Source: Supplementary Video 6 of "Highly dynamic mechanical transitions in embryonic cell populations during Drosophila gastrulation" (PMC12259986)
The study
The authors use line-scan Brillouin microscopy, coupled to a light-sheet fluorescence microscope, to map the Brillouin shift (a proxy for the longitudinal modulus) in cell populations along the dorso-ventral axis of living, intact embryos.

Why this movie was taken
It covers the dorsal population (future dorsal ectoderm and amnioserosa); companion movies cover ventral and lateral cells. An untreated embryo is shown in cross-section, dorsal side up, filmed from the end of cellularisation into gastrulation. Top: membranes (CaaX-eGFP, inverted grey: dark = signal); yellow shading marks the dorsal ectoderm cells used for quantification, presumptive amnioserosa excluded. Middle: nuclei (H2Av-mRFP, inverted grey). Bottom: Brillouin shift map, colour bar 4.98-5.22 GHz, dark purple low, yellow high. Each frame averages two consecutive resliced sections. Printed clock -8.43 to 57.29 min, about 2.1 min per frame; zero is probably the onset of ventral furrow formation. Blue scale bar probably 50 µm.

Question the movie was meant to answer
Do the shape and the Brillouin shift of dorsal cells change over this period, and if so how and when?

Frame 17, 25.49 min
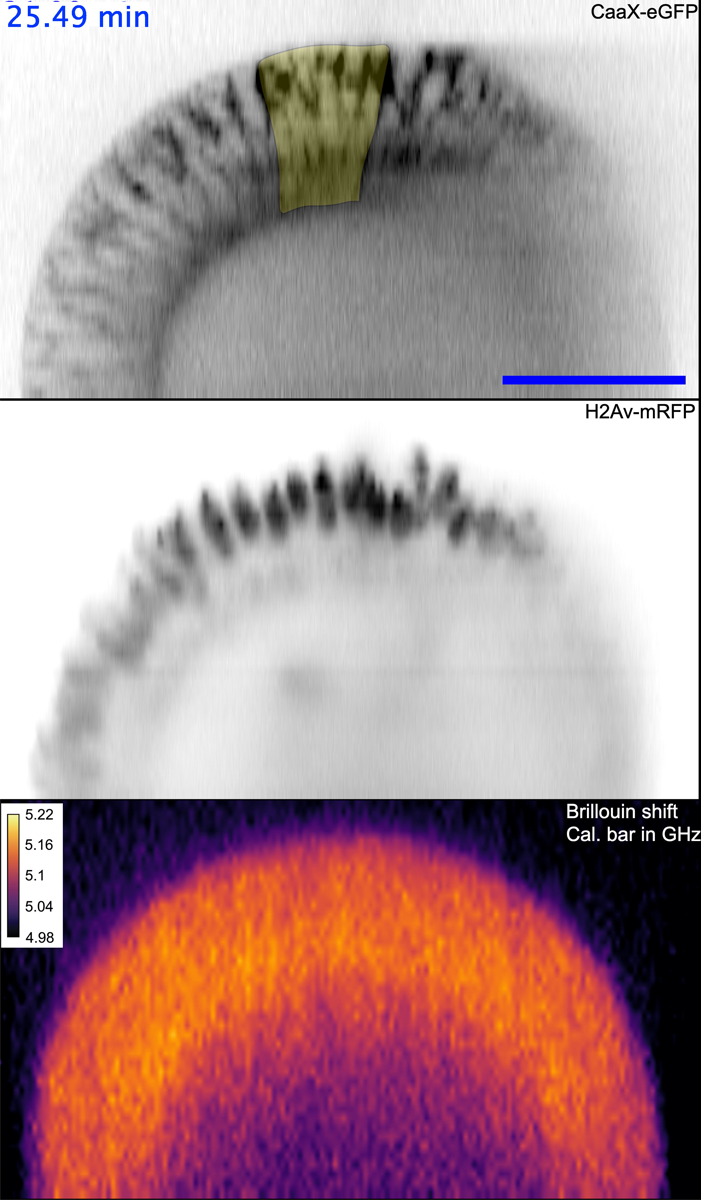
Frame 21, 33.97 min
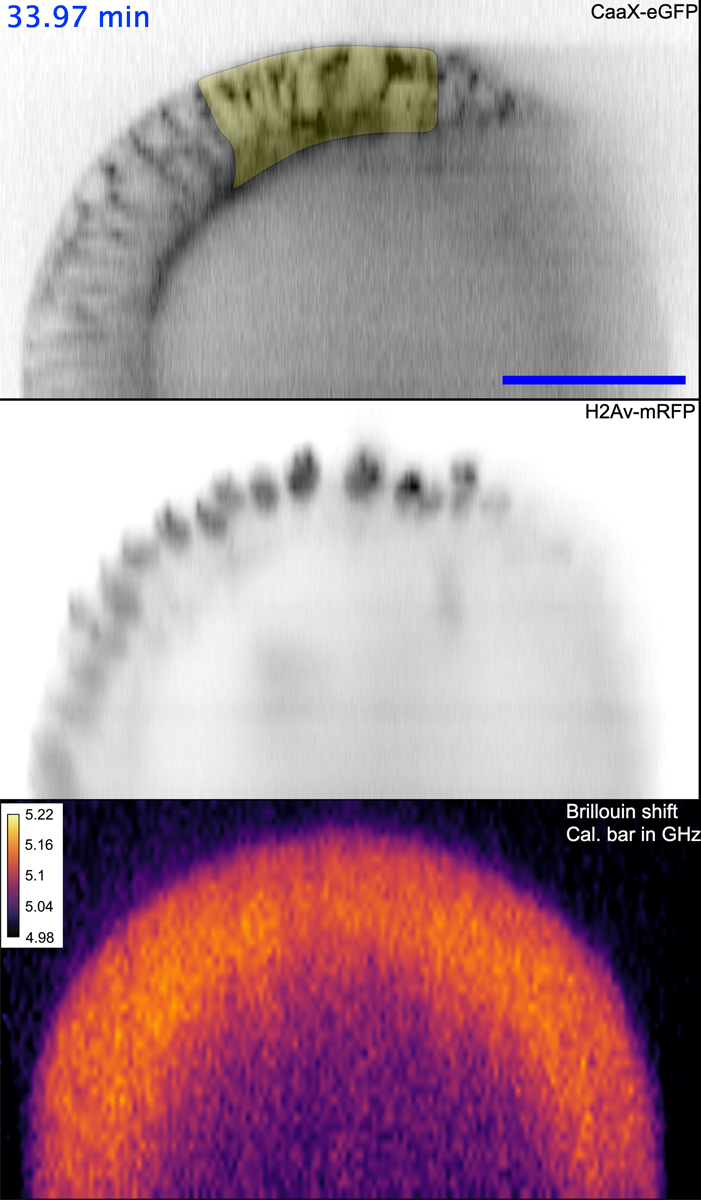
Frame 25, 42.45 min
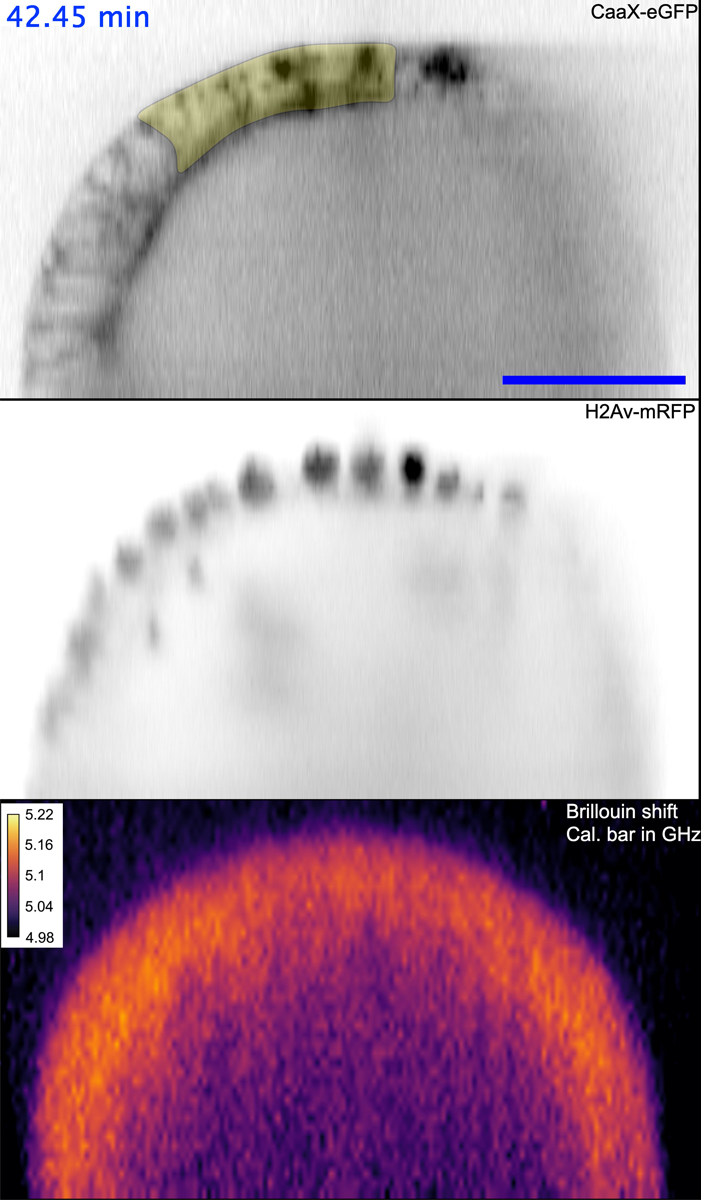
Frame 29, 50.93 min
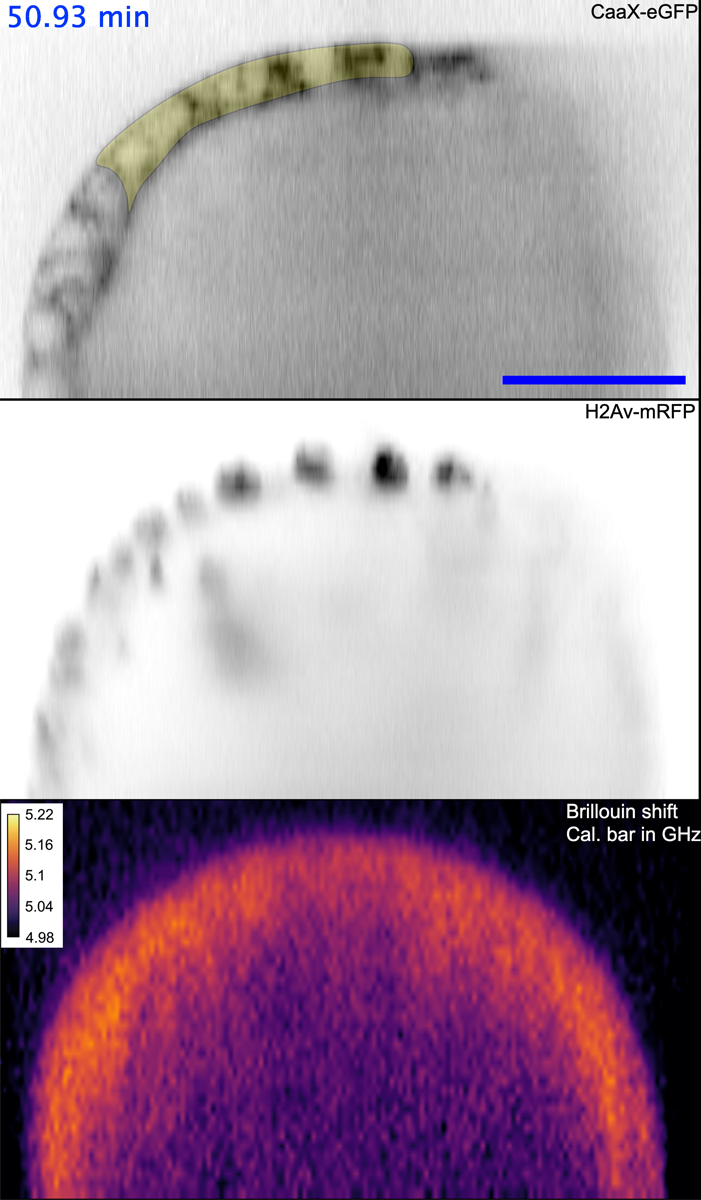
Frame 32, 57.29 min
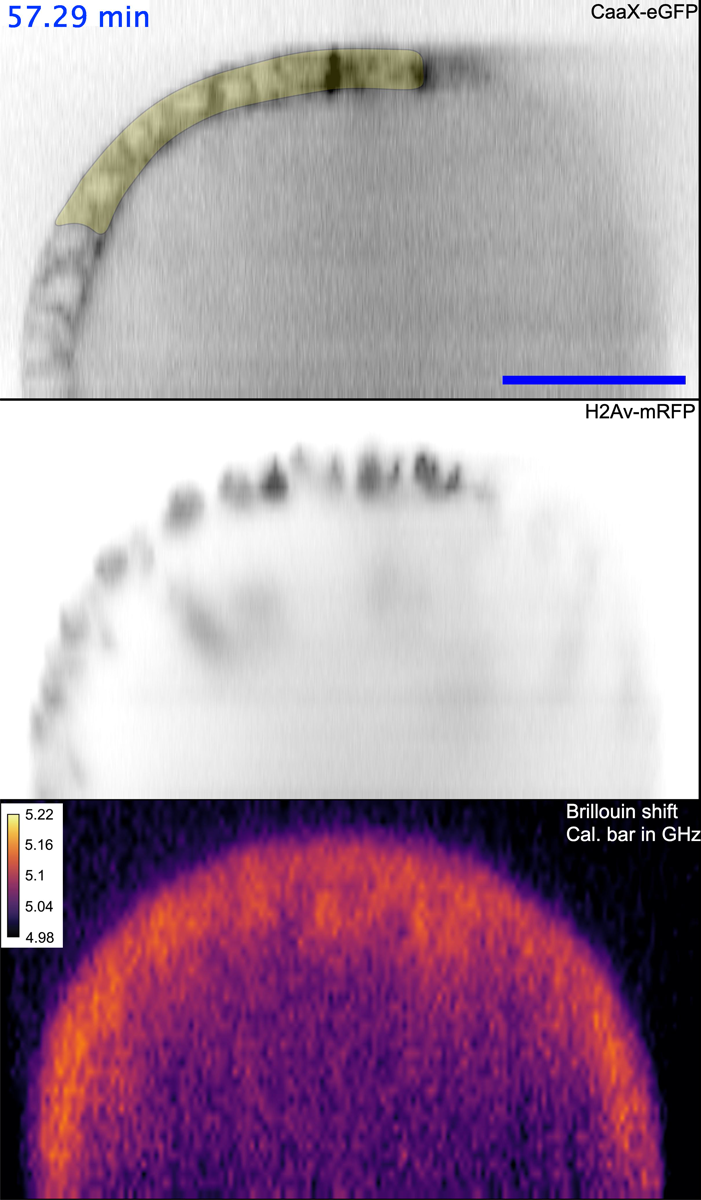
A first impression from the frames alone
A diffuse H2Av cloud appears deep in the yolk at about 23-25 min, then sharpens into an oblique streak. Seen: the yolk core is almost empty of H2Av early. A faint cloud appears near 23-25 min, roughly as the early concentric H2Av band beneath the epithelium fades. It persists and becomes a denser oblique streak from about 44 min to the end. It is separate from the small bodies just under the flank epithelium, and the notes do not explain it. Inference: it could be a group of yolk nuclei, a pool of droplet- or yolk-bound H2Av swept inward by yolk flow, or blurred light from invaginating tissue nearing the section during germband extension. Its oblique axis differs from the vertical smear of the nuclei, so axial blur alone does not easily explain it. If it moves with the yolk, it would be an unplanned tracer of internal flow while the dorsal sheet spreads.

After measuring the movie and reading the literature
Histone-bright bodies drift through the fly embryo's yolk
In one fly embryo, two or three blurred histone-labelled bodies, perhaps yolk nuclei, shift up and outwards in the yolk as the back of the embryo thins, and two of them stacked together look like a slanted streak.

What could not be tested comes first. The identity of these bodies needs the raw stack along the head-tail axis, a DNA or droplet co-label and an unlabelled embryo; none is available. There is one dorsal embryo, so nothing here is replicated.

The fly embryo's yolk keeps some nuclei when the others form the surface epithelium (established knowledge). Here a diffuse histone-labelled cloud in the yolk was said to appear at about 23-25 min and sharpen into an oblique streak.

The signal is real: nearly five times the yolk variation at frame 17 and more than ten times at frames 26-31, while epithelial nuclei grow fainter in the display. A weak spot chains back to frames 9-13 but is no brighter than other yolk texture. The membrane channel shows no matching rise.

The 'sharpening' needs another description. From frame 21 the left signal holds two maxima, mostly 15-22 um apart, whose joining line ends more tilted than it began (3 to 23 degrees, not steadily) while both shift towards the flank at about 1.3-1.5 um/min. The upper brightens and is lost; one compact body remains. So the streak is largely two stacked bodies, perhaps passing through the section. Simple vertical blur does not explain the tilt, as the first reader said.

One right-hand body also rises but moves the other way, at +1.15±0.12 against -0.61±0.06 um/min. Yolk dragged by the spreading sheet would do this. Against that, the speeds differ twofold, mid-yolk tracks show no consistent rise, there is no independent null, and the right body is a vertical streak that could be blur. I put the flow reading at 15%.

Yolk nuclei are the best identity, about 60%, inferred from compactness late on, depth and lack of membrane. None resolves as a sharp nucleus, and at frames 21-25 the signal is broader than one. Droplet-bound histone (PMC6089599), tissue outside the section and optics remain open. Isolated bodies are visible by eye in 2 of 3 companion movies, but the streak and the motion are in none. Brillouin values follow a radial gradient and do not decide.

The source paper prints the cloud and streak in Fig. 1f without comment; the passages, legends and review file searched do not mention it. Figs 3-5 and the supplementary figures were not viewed. Searches of titles and abstracts found no paper tracking such bodies. I rate it probably ordinary yolk nuclei, of modest interest.

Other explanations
1. Pooled droplet- or yolk-bound H2Av, about 17%. For: the concentric band fades as the cloud becomes clear; H2Av binds droplets, which move towards the central yolk early in cycle 14 (PMC6089599); broad shape at frames 21-25. Against: later compact and brighter, moving out and up rather than inward.
2. Out-of-section tissue (posterior midgut, germband, mesoderm), about 13%. For: midgut invagination is under way by 21 min in Video 9; a dark mass appears deep in the ventral movie at 46 min; a left-right pair could be a paired structure. Against: no CaaX rise (though deep CaaX signal scatters, as the Methods say, a check, so this is weak); small and single at frame 31; visible by 25 min.
3. Optical artefact, about 10%. For: vertical smears lie under bright crest nuclei in early frames, the right body is a vertical streak, and late right-hand streaks tilt opposite to the left one, as a lens effect would. Against for the left body: changing lobe tilt, sideways drift, and flank nuclei on the same side smearing near vertical (about 0 to -7 degrees).
Brillouin does not decide: the streak (5.052-5.080 GHz) lies between lateral and medial neighbours, as a radial gradient predicts; it exceeds its mirror point by 1-23 MHz, with no matched off-centre control.

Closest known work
Nearest paper opened: PMC6089599 (passages read). Same: H2Av reporters, including H2Av-mRFP, in fly embryos; exchange between lipid droplets and nuclei; droplets move towards central yolk in cycle 14. Different: earlier stages; passages returned do not describe yolk nuclei or gastrulation-stage yolk motion. Left as new: only that a few H2Av bodies can be followed in the yolk under the dorsal sheet in one embryo.
PMC4846315 (passages read): gastrulation mechanics; yolk modelled as incompressible fluid; no tracked yolk bodies in passages read.
Abstract or opening only: PMC11586522, viscous shear in ventral furrow; PMC10172129, line-scan Brillouin method; PMC9535449, H2Av fusions mark nuclei.
That fly yolk keeps some nuclei is established knowledge. My searches found no open paper tracking them here, but they cover titles and abstracts only.

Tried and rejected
A first blob finder locked on to the epithelium or sub-epithelial band up to frame 19 and was discarded for those frames. A free tracker switched lobes between frames 29 and 30, so lobes were linked by hand. Earlier onset (frames 9-13) was not above other yolk spots. Brillouin contrast was confounded by the radial gradient. Random-start trackers fell mostly into the same left and right bodies, so they are not a null; mid-yolk tracks gave no consistent rise. The left body's upward speed depends on the frames used: 0.48 over frames 16-22 with a tight search, 0.77 over frames 13-20, 1.0-1.4 later.

